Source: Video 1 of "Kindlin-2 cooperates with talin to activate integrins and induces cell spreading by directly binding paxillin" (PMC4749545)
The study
The authors made immortalised mouse kidney fibroblasts lacking both talin-1 and talin-2 (TlnKo) or both kindlin-1 and kindlin-2 (KindKo), and test what these integrin-binding proteins do in integrin activation, adhesion, spreading and signalling.

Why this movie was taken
It compares live cells of three lines after seeding on glass coated with fibronectin, an integrin ligand. Three panels side by side, labelled in the frames: left KindCtr (floxed parental control, kindlins present), middle TlnKo, right KindKo. Phase contrast, 100x objective, no fluorescent marker. The text cites the movie when describing cells treated with Mn2+, which activates integrins from outside the cell; the caption does not state Mn2+, so its use in each panel is not confirmed. The printed clock (h:min:s) runs from 5 to 30 min, the caption says recording began 5 min after seeding, and the frame count fits 30 s intervals. Scale bar 10 µm.

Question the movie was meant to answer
How do the shape, spread area and edge of each cell change over time on fibronectin, and how do the three lines differ?

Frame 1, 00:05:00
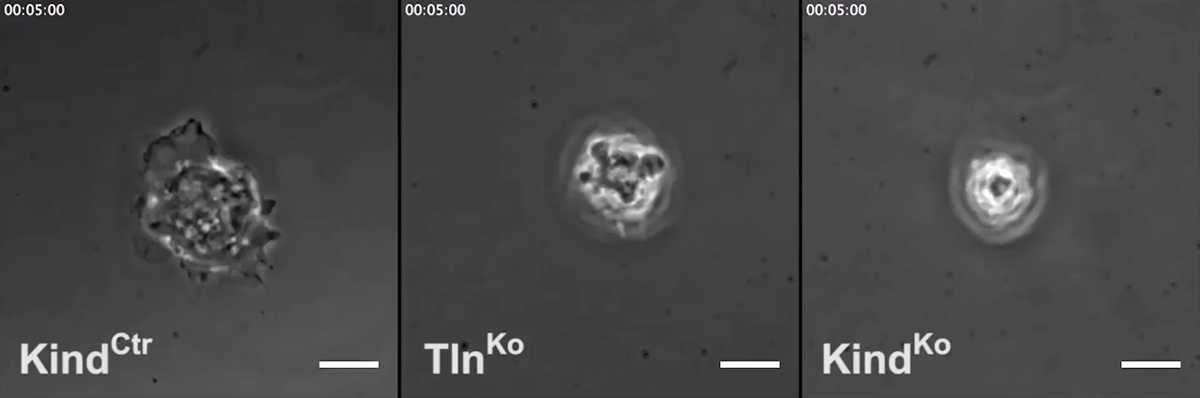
Three fibroblasts have just settled on fibronectin, and each must turn contact into spreading. Fibronectin is bound by integrins, whose cytoplasmic tails recruit talin and kindlin. From other work, talin helps switch integrins to high affinity and couples them to actin, while kindlin supports activation and clustering and recruits partners such as paxillin that signal toward Rac and Arp2/3. Actin polymerisation can then push out a lamellipodium that new adhesions hold down. Removing either protein family asks which of these steps each one serves. If Mn2+ is present, which is not confirmed, integrins could bind without inside activation, leaving mainly the later steps exposed.

At 5 min the control cell is already spreading: thin, phase-dark sheets with jagged, spiky margins extend beyond its granular body, so the cell covers roughly 25 by 30 µm. Its spikes are probably filopodia or small ruffles. The TlnKo and KindKo cells remain rounded and phase-bright, so they are still thick, and neither shows a clear lamella. The TlnKo surface carries dark lumps, possibly blebs or folds, while the KindKo body is the most compact, about 12 µm across. The smooth rings around both are probably phase halos from tall cells, so I would not count them as spread area.

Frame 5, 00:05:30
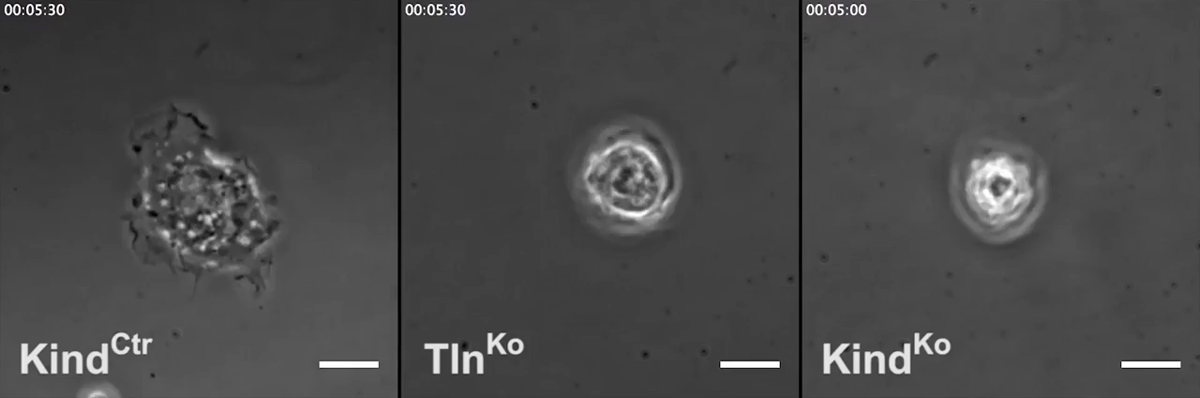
The control cell keeps converting adhesion into spreading. Its thin sheets creep outward by roughly 1-2 µm on the upper and left sides in 30 s, and the lower-left protrusions look more continuous. The bright rim of the cell body fades and granules lie farther apart, so the body is probably flattening as its contents move into the new lamella. Wavy dark lines at the margin are probably ruffles, where actin pushes membrane up that adhesions have not yet pinned; fine spikes persist below.

The TlnKo cell reorganises its surface without gaining clear spread area. Its dark lumps vanish, leaving a smoother rounded outline. Their loss within 30 s fits bleb retraction, which in other cells is driven by actomyosin rebuilding beneath the membrane, though folds smoothing out or a change in focal height could look similar.

The KindKo panel is unchanged, but its clock still reads 00:05:00, so this says nothing about that cell's behaviour.

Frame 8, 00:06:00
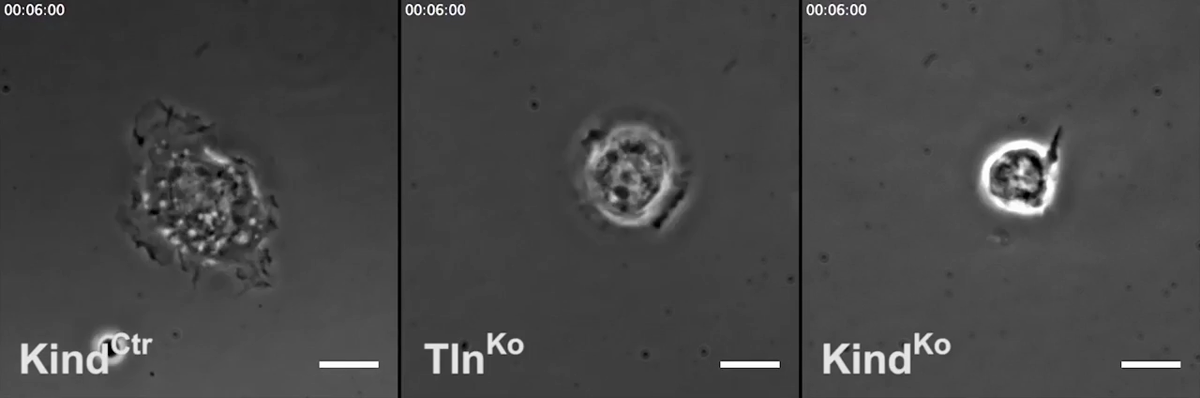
The TlnKo cell probably begins to put out a low, even skirt, so talin may not be needed to start spreading. Fine dark ribs now stand in a ring all round its body, inside a faint pale rim about 21-25 µm across, and ribs fit a thin actin-driven sheet better than a smooth phase halo. A dark, blade-like projection about 8-9 µm long lies along one flank at that ring, with a small lump on the opposite side, while the body stays round. The blade is probably a ruffle rising from the sheet, although phase contrast cannot show whether the sheet touches fibronectin. Because the cell's interior has also sharpened, a focal shift could have hidden such structures at 5:30, which weakens my bleb-retraction reading.

The KindKo clock jumps a full minute. Its cell lies about 4 µm from where it was and bears a dark spike of roughly 6 µm, so it is probably weakly held and may be rolling or wobbling, unless the stage moved. Its sharp, bright rim marks a tall, unspread cell, though focus has changed.

The control keeps its broad lamella while the ruffled margin rearranges, with little net gain, as if protrusion and withdrawal nearly balance.

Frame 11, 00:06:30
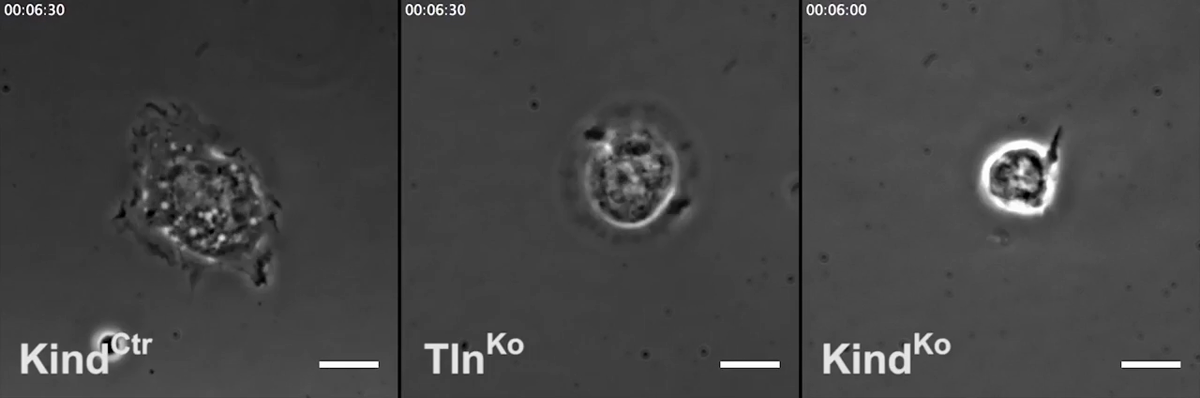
The TlnKo cell widens its skirt evenly in all directions, as in isotropic spreading. The ring of dark ribs moves outward all round and its pale rim reaches about 26 µm, while the body inside stays round and thick. Meanwhile the blade shortens from about 8-9 to 4 µm and the opposite lump persists. Such even advance needs actin to push and probably some grip on fibronectin, but not talin; the blade is probably a short-lived ruffle on the sheet. A focal change could exaggerate the widening, though it would not by itself explain ribs advancing on every side.

The control cell is reorganising its edge rather than gaining much area. At its lower-right corner, several separate ruffles have drawn together into one dense, dark tuft about 6 µm long, and the margin between that corner and the lower spike is now a smooth inward curve. The left flank also ends in a sharper point, while the looped ruffle at the top has broken up. Corners joined by concave edges suggest that a few sites are held on fibronectin while membrane and cortical tension pull in the margin between them. The adhesions themselves are not visible, and the dark tuft is probably upfolded membrane.

The KindKo clock still reads 00:06:00, so its unchanged image gives no new information about stability.

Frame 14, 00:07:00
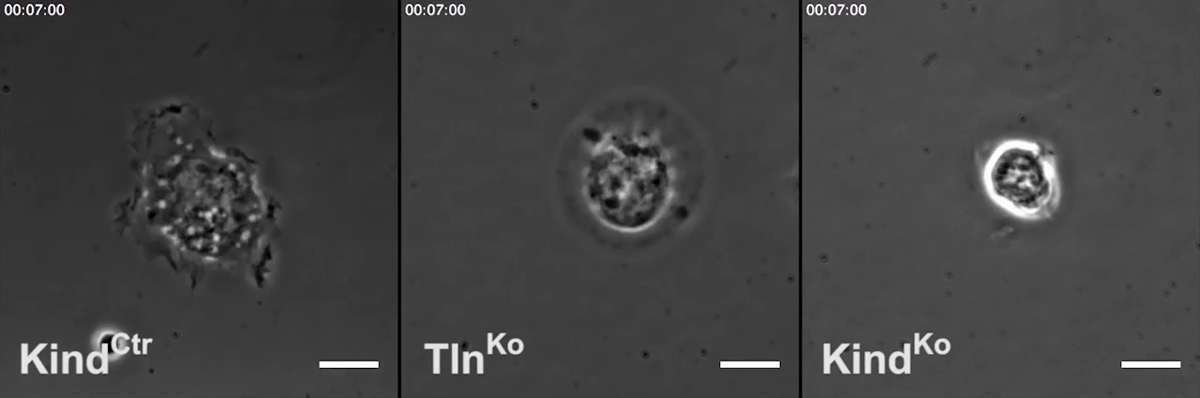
The TlnKo cell completes an even skirt: its pale rim now lies about 27 µm across, with dark ribs just inside it, around a body still thick enough to keep a bright lower edge. Short, blunt projections begin to show round the upper body, perhaps folds where the body meets the sheet. The blade is reduced to a dot of about 2 µm and the opposite lump persists, so ruffles on the sheet come and go while the sheet itself remains. The rim looks blurred, so its exact width is uncertain.

The control cell keeps remodelling its edge around a few persistent corners. Its lower-right tuft draws out into a thinner, serrated ridge about 7 µm long, while its outer tip barely moves. The neighbouring spike darkens and sharpens, with the concave margin still between them. Stable tips beside shifting folds fit anchored corners with actin-driven ruffling around them. On the right flank two small ruffles merge, and the fold above lengthens, with little net spreading.

The KindKo cell, now 60 s on, no longer shows its spike, leaving only a faint fringe that may be small blebs or ruffles. Its tall, phase-bright body stays in place, so the earlier displacement was not sustained rolling.

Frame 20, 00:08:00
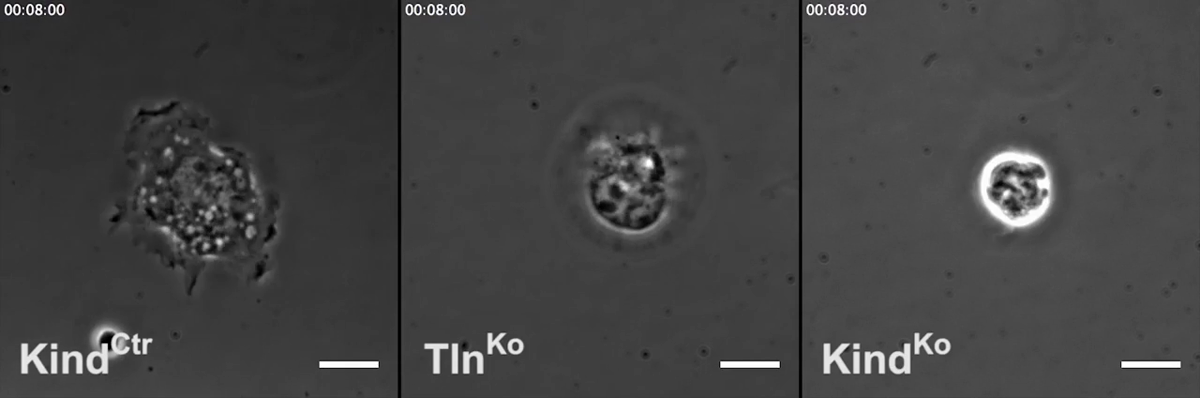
The TlnKo cell holds its skirt, which stays about 27 µm across with dark ribs still inside its rim, so without talin the sheet is not at once drawn back. The dot on one flank is lost by 7:30 and the lump opposite has faded by 8:00, so these ruffles were temporary although the sheet under them lasts. Blunt radial projections spread from the upper half of the body, probably folds leading into the skirt. The thick lower body keeps a bright edge, so flattening is incomplete.

The control cell keeps its foothold while its folds turn over. Along the top, scattered ruffles open into a thin wavy edge, then gather into one dark fold about 7 µm long. The lower-right ridge breaks into loops and condenses into a shorter lump, its tip drawing in by about 1 µm, while the lower spike and left point extend by about as much. This trade between corners suggests that actin-driven protrusion continues but gains only a little area.

The KindKo cell rounds up further. Its fringe disappears, and its body shifts about 2 µm toward a faint wisp beside it as its internal pattern rearranges, which fits rocking on weak attachments, possibly a thin tether.

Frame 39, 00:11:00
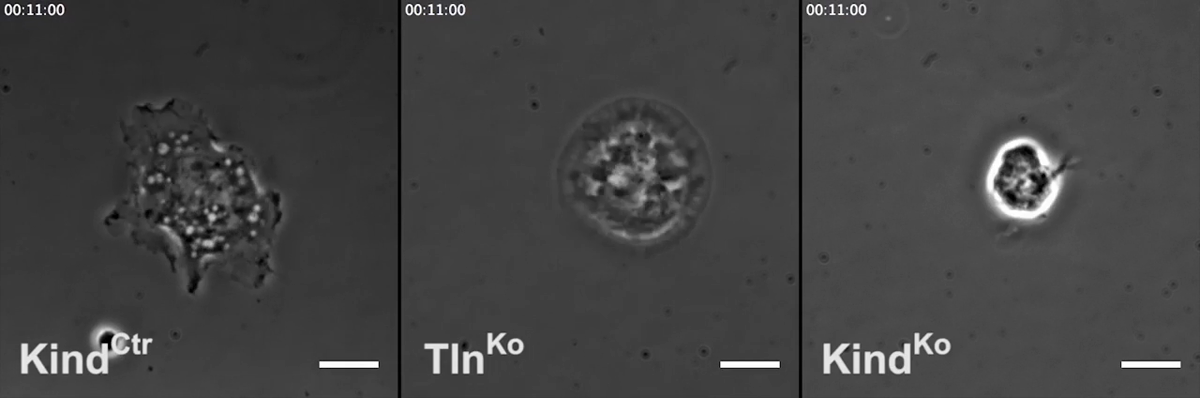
The TlnKo cell now shows itself as a low, circular sheet, so it has probably spread evenly without talin. Between 8:30 and 9:00 its bright-edged body gives way to a pale, broad interior with radial streaks, probably folds or microspikes, inside a sharp rim about 28 µm across. The rim had nearly this width already, so the sudden change is probably part flattening of the body and part focus settling on the glass, where a thin sheet would lie. The rim keeps its round outline until 11:00, when it is about 26 µm across and a bright arc appears inside its lower edge, perhaps the body starting to thicken there. Such even spreading would need only weak links between integrin and actin.

The KindKo cell still protrudes without spreading. A blunt bulge, probably a bleb, appears at 9:00 and is gone by 10:00, when a lobe about 6 µm long projects over the spot where the wisp lay. By 11:00 that lobe has gone and the wisp shows again in the same place, while a short spike elsewhere has grown into a forked projection of about 5 µm. Its tall, bright body stays near one place, so cortical activity probably continues without lasting adhesion.

The control cell flattens slightly and sharpens its left and lower corners around a deepening concave edge, fitting tension between anchored sites.

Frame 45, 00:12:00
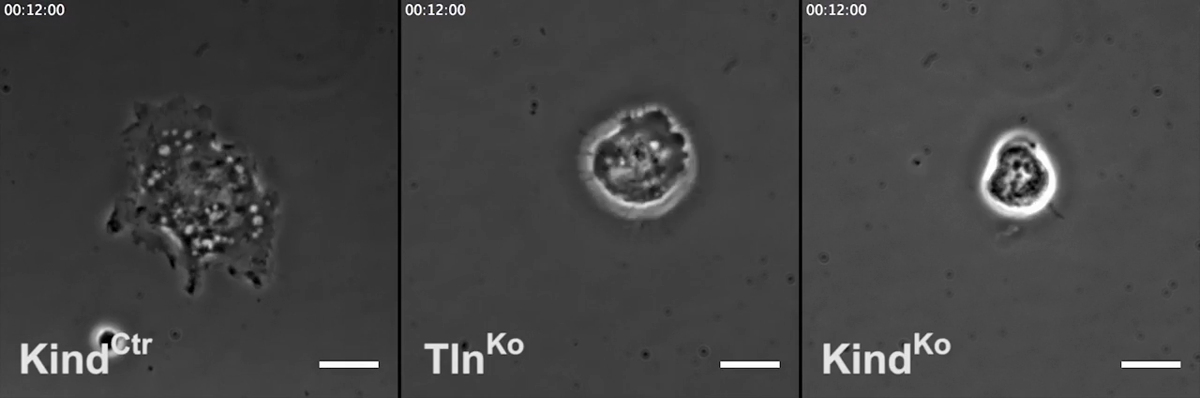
The TlnKo cell gives up much of its spread area. Its rim shrinks from about 26 to 20 µm across in one minute, mostly on its lower and left sides (about 4-5 µm inward), while the upper edge stays nearly in place at first. By 11:30 the lower margin is angular and bright, and by 12:00 a thicker body sits inside a narrow bright border crossed by fine radial lines, probably retraction fibres or microspikes, with small dark lobes on one flank. The withdrawal is one-sided, and faint hair-like lines lie on the ground just vacated, so a focal shift alone is unlikely and the skirt was probably both real and attached. Without talin, integrins probably hold actin too loosely to resist contraction, letting the lamella peel back.

The KindKo cell loses its forked projection, leaving only a thin stub; the body stays tall and becomes slightly triangular, still without a foothold.

The control cell keeps its corners and area while ruffles flicker between them: a fold appears at the upper left and disperses, and the lower-right tuft condenses again, as expected if adhesions outlast the ruffles.

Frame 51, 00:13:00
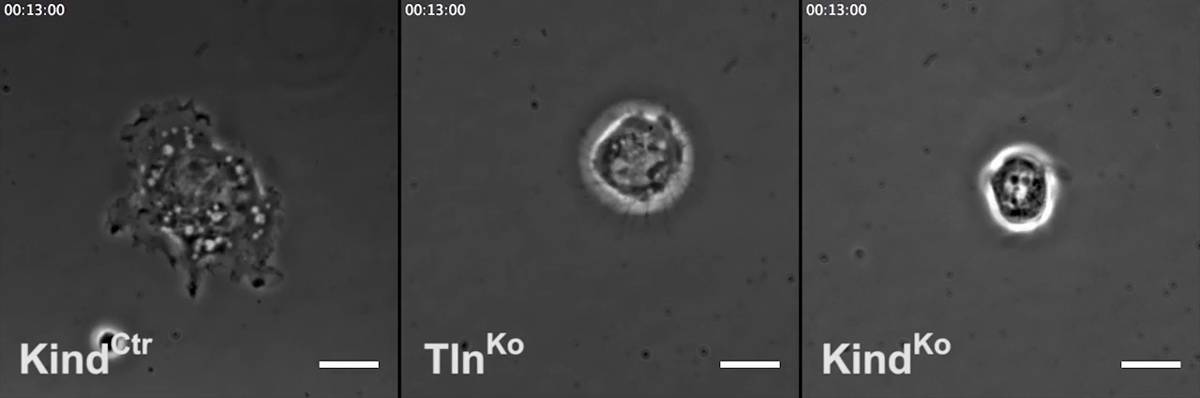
The TlnKo cell stops losing ground and settles into an isotropic shape. Its rim holds at about 19 µm across, while the thick body rounds up, its dark flank lobes flatten away, and the pale border widens to roughly 2-3 µm, now finely striated all round. Hair-like lines reach beyond the lower margin, within the ground the skirt has just left, so they are probably retraction fibres still attached to fibronectin, although new microspikes would look similar. Weak contacts may therefore persist without talin. Part of the bright border is probably a phase halo from the thicker body.

The KindKo cell shifts bodily by about 2.5 µm toward the faint wisp beside it, losing its triangular shape and lateral stub. Two dark spots inside travel with it, so this is mostly sliding or swaying rather than rolling, as expected if few attachments hold it.

The control cell keeps its lower spike and concave edge while ruffles curl up along the top. The lower-right tuft disperses, then re-forms as a rounded fold, again without clear area gain.

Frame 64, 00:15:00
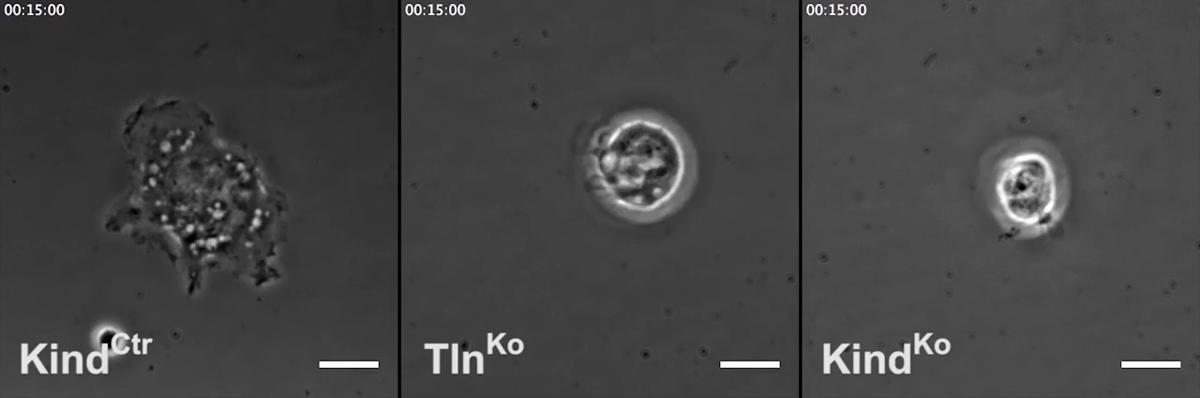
The TlnKo cell starts blebbing, so pressure inside it is probably finding weak points where membrane and cortex separate. A smooth, rounded protrusion about 5 µm across balloons from its upper-left flank by 14:00 and persists at 14:30. A small lower-right one has gone by then, while another has swelled at the lower left. By 15:00 only blurred lobes remain on the left, beside a rounder, brighter-rimmed body. The hair-like lines below are no longer visible, so its last contacts may be failing, although focus has also changed.

The KindKo cell bulges sideways into a notched oval by 14:00, with thin blurred processes on its bulging side, then draws back. By 15:00 a dark, branched structure about 3 µm long stands where the wisp lay, within about 1 µm of it, so the two are probably one object: a cell process held on the glass, or debris beside it. A small flat patch, about 2-3 µm, shows on the other side of the lower edge and may be a first bit of lamella. Structures at the glass sharpen as the body dims, so focus has probably dropped, and low sheets before 15:00 could have been missed. The pale ring about 16 µm across is then probably a halo.

The control cell holds its corners while its lower-right fold loosens into a serrated edge, with no clear area gain.

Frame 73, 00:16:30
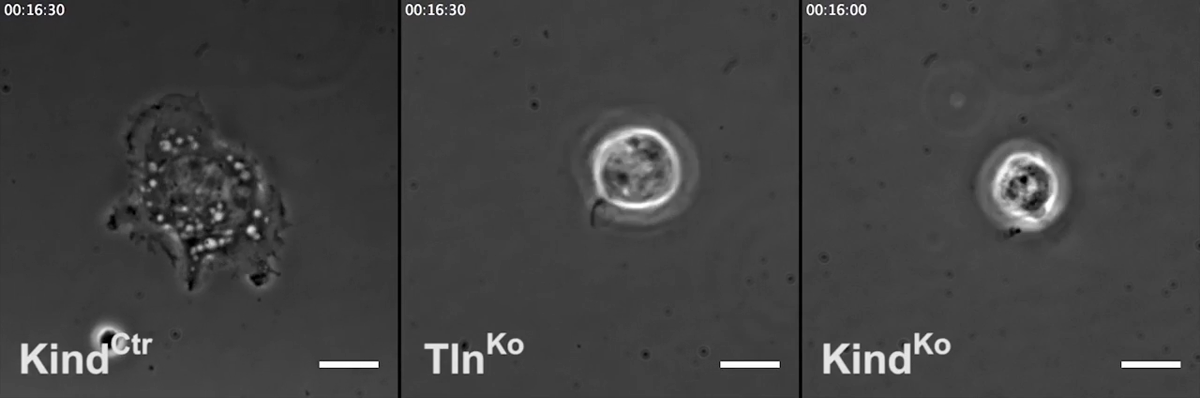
The TlnKo cell takes back its blebs and rounds up, as expected if its cortex heals and contracts around a body with little grip. Its blurred left-hand lobes resolve by 15:30 into two small loops of membrane. By 16:00 the lower one is about 5 µm across, and by 16:30 both are gone, leaving a thin, curved process of roughly 5 µm where the lower loop stood. That process may be a collapsed bleb or fold seen edge-on, or a new ruffle. The body becomes nearly circular, about 14 µm wide, but does not drift away, so my suggestion that its last contacts were failing remains unsupported.

The KindKo cell also rounds from an oval. The branched structure beside it looks shorter and denser, while a faint, blurred grey fan now shows where the small flat patch lay, perhaps a thin sheet slightly out of focus. Its surrounding ring stays smooth and near 15-16 µm, as expected of a halo rather than a growing lamella.

The control cell holds its corners and spread area while its top ruffles thin and its lower-right edge condenses into a compact fold, so ruffling there still turns over without displacing the footholds.

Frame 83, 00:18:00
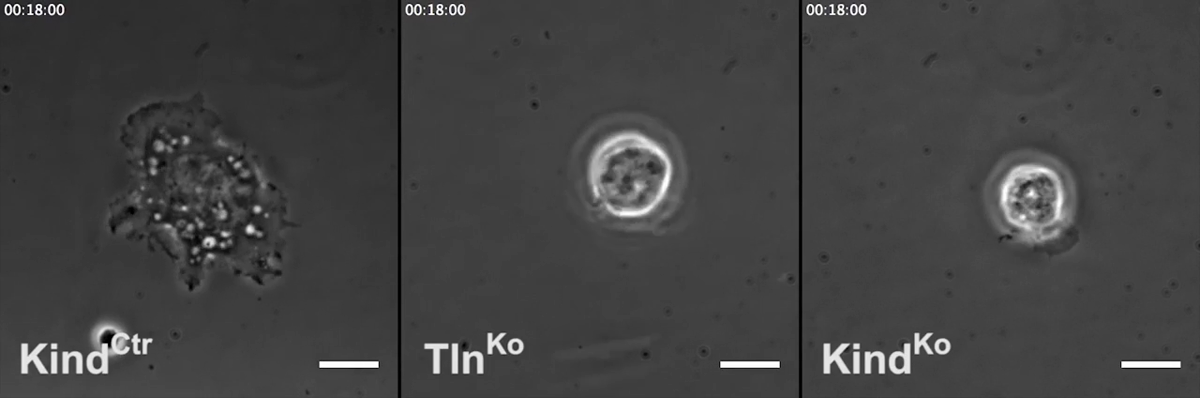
The KindKo cell now makes its most convincing lamella so far, so it can still build a thin actin-driven sheet without kindlin. By 17:00 a jagged, phase-dark flap about 5 µm long emerges below the body's lower-right edge. Its clock skips 17:30, and by 18:00 the flap is a smoother crescent roughly 8 µm wide but reaching less far outward. Its flat, dark look argues against a bleb and suggests spikes being filled in or replaced by a continuous sheet, perhaps on fibronectin, though phase contrast cannot prove attachment. The body rounds up rather than flattening, so spreading remains local.

The TlnKo cell keeps blebbing at one site. Its curved process gives way to two short pegs at 17:00, then a rounded 5-6 µm lobe at 17:30, nearly gone by 18:00, as expected if that patch of cortex is repeatedly weak.

The control cell keeps its footholds as its lower-right fold reopens into a serrated edge and its left point broadens, with little area gained.

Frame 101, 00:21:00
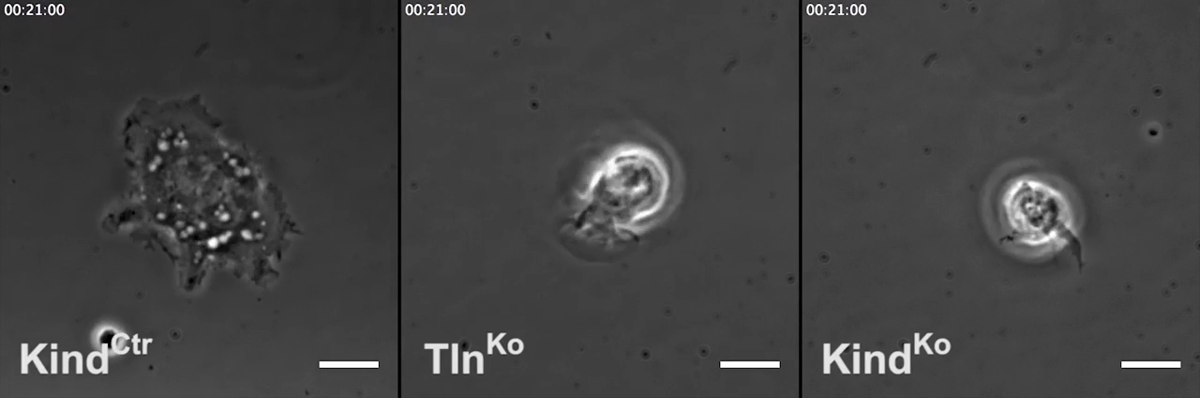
Both knockout cells now push out thin membrane on one side, so actin-driven protrusion continues without talin or kindlin, but only the KindKo sheet is clearly seen to collapse. By 19:00 the KindKo crescent has become a fan about 8 µm across while the body shifts roughly 2 µm away, which probably also exposes more of the sheet. By 20:00 the body has swung back and the fan has split into two points; by 21:00 one tapered, curved process of about 9 µm remains. Tension probably gathered a poorly held lamella into a strand.

The TlnKo cell builds from small lower-left lobes to ribbed, petal-like projections by 20:30, then a folded fan about 14 µm wide at 21:00, still beside a tall body. Dark ribs favour ruffles over blebs, so some lobes I called repeated blebs there may have been early ruffles.

The control cell keeps its corners while its curled top ruffles thin into a flatter edge and its left point narrows, again with little area gained.

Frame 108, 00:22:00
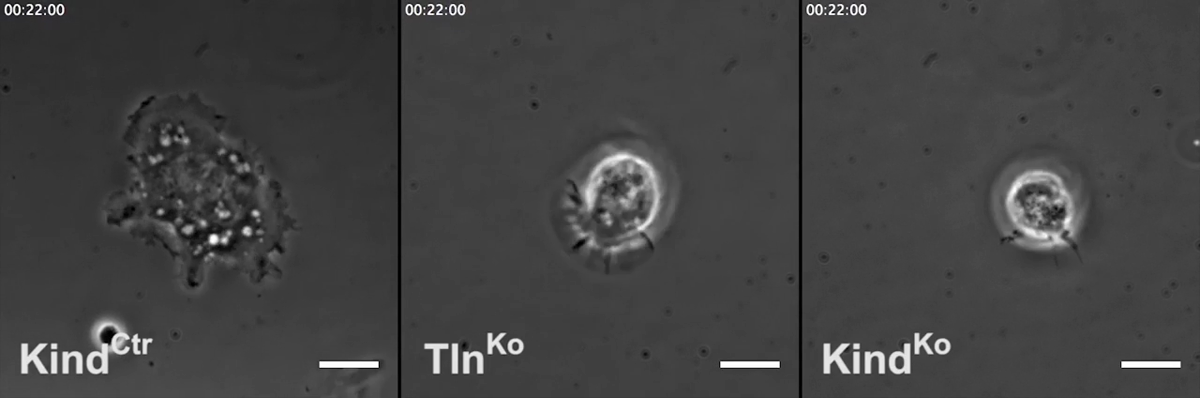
The TlnKo cell widens its lamella around the body, so without talin it can still extend a thin actin-driven sheet along much of its edge. By 21:30 the fan has swung toward the left flank, with a smooth arc-shaped margin and dark ribs, while its lower-right part fades. By 22:00 a thin skirt about 4-5 µm wide wraps the left and lower sides, crossed by short radial folds, as the body rounds up. Protrusion probably shifts along the edge as some sectors withdraw and others start. The tall body shows that the sheet is not yet pulling the cell flat, and its grip on fibronectin remains unproven.

The KindKo cell, now a minute later, loses more of its strand, which thins and shortens from about 9 to 5 µm, fitting a collapsed lamella being withdrawn. A small spike on the other side stays in place, perhaps a weak contact.

The control cell keeps its corners while its top edge smooths slightly, again with little area gained.

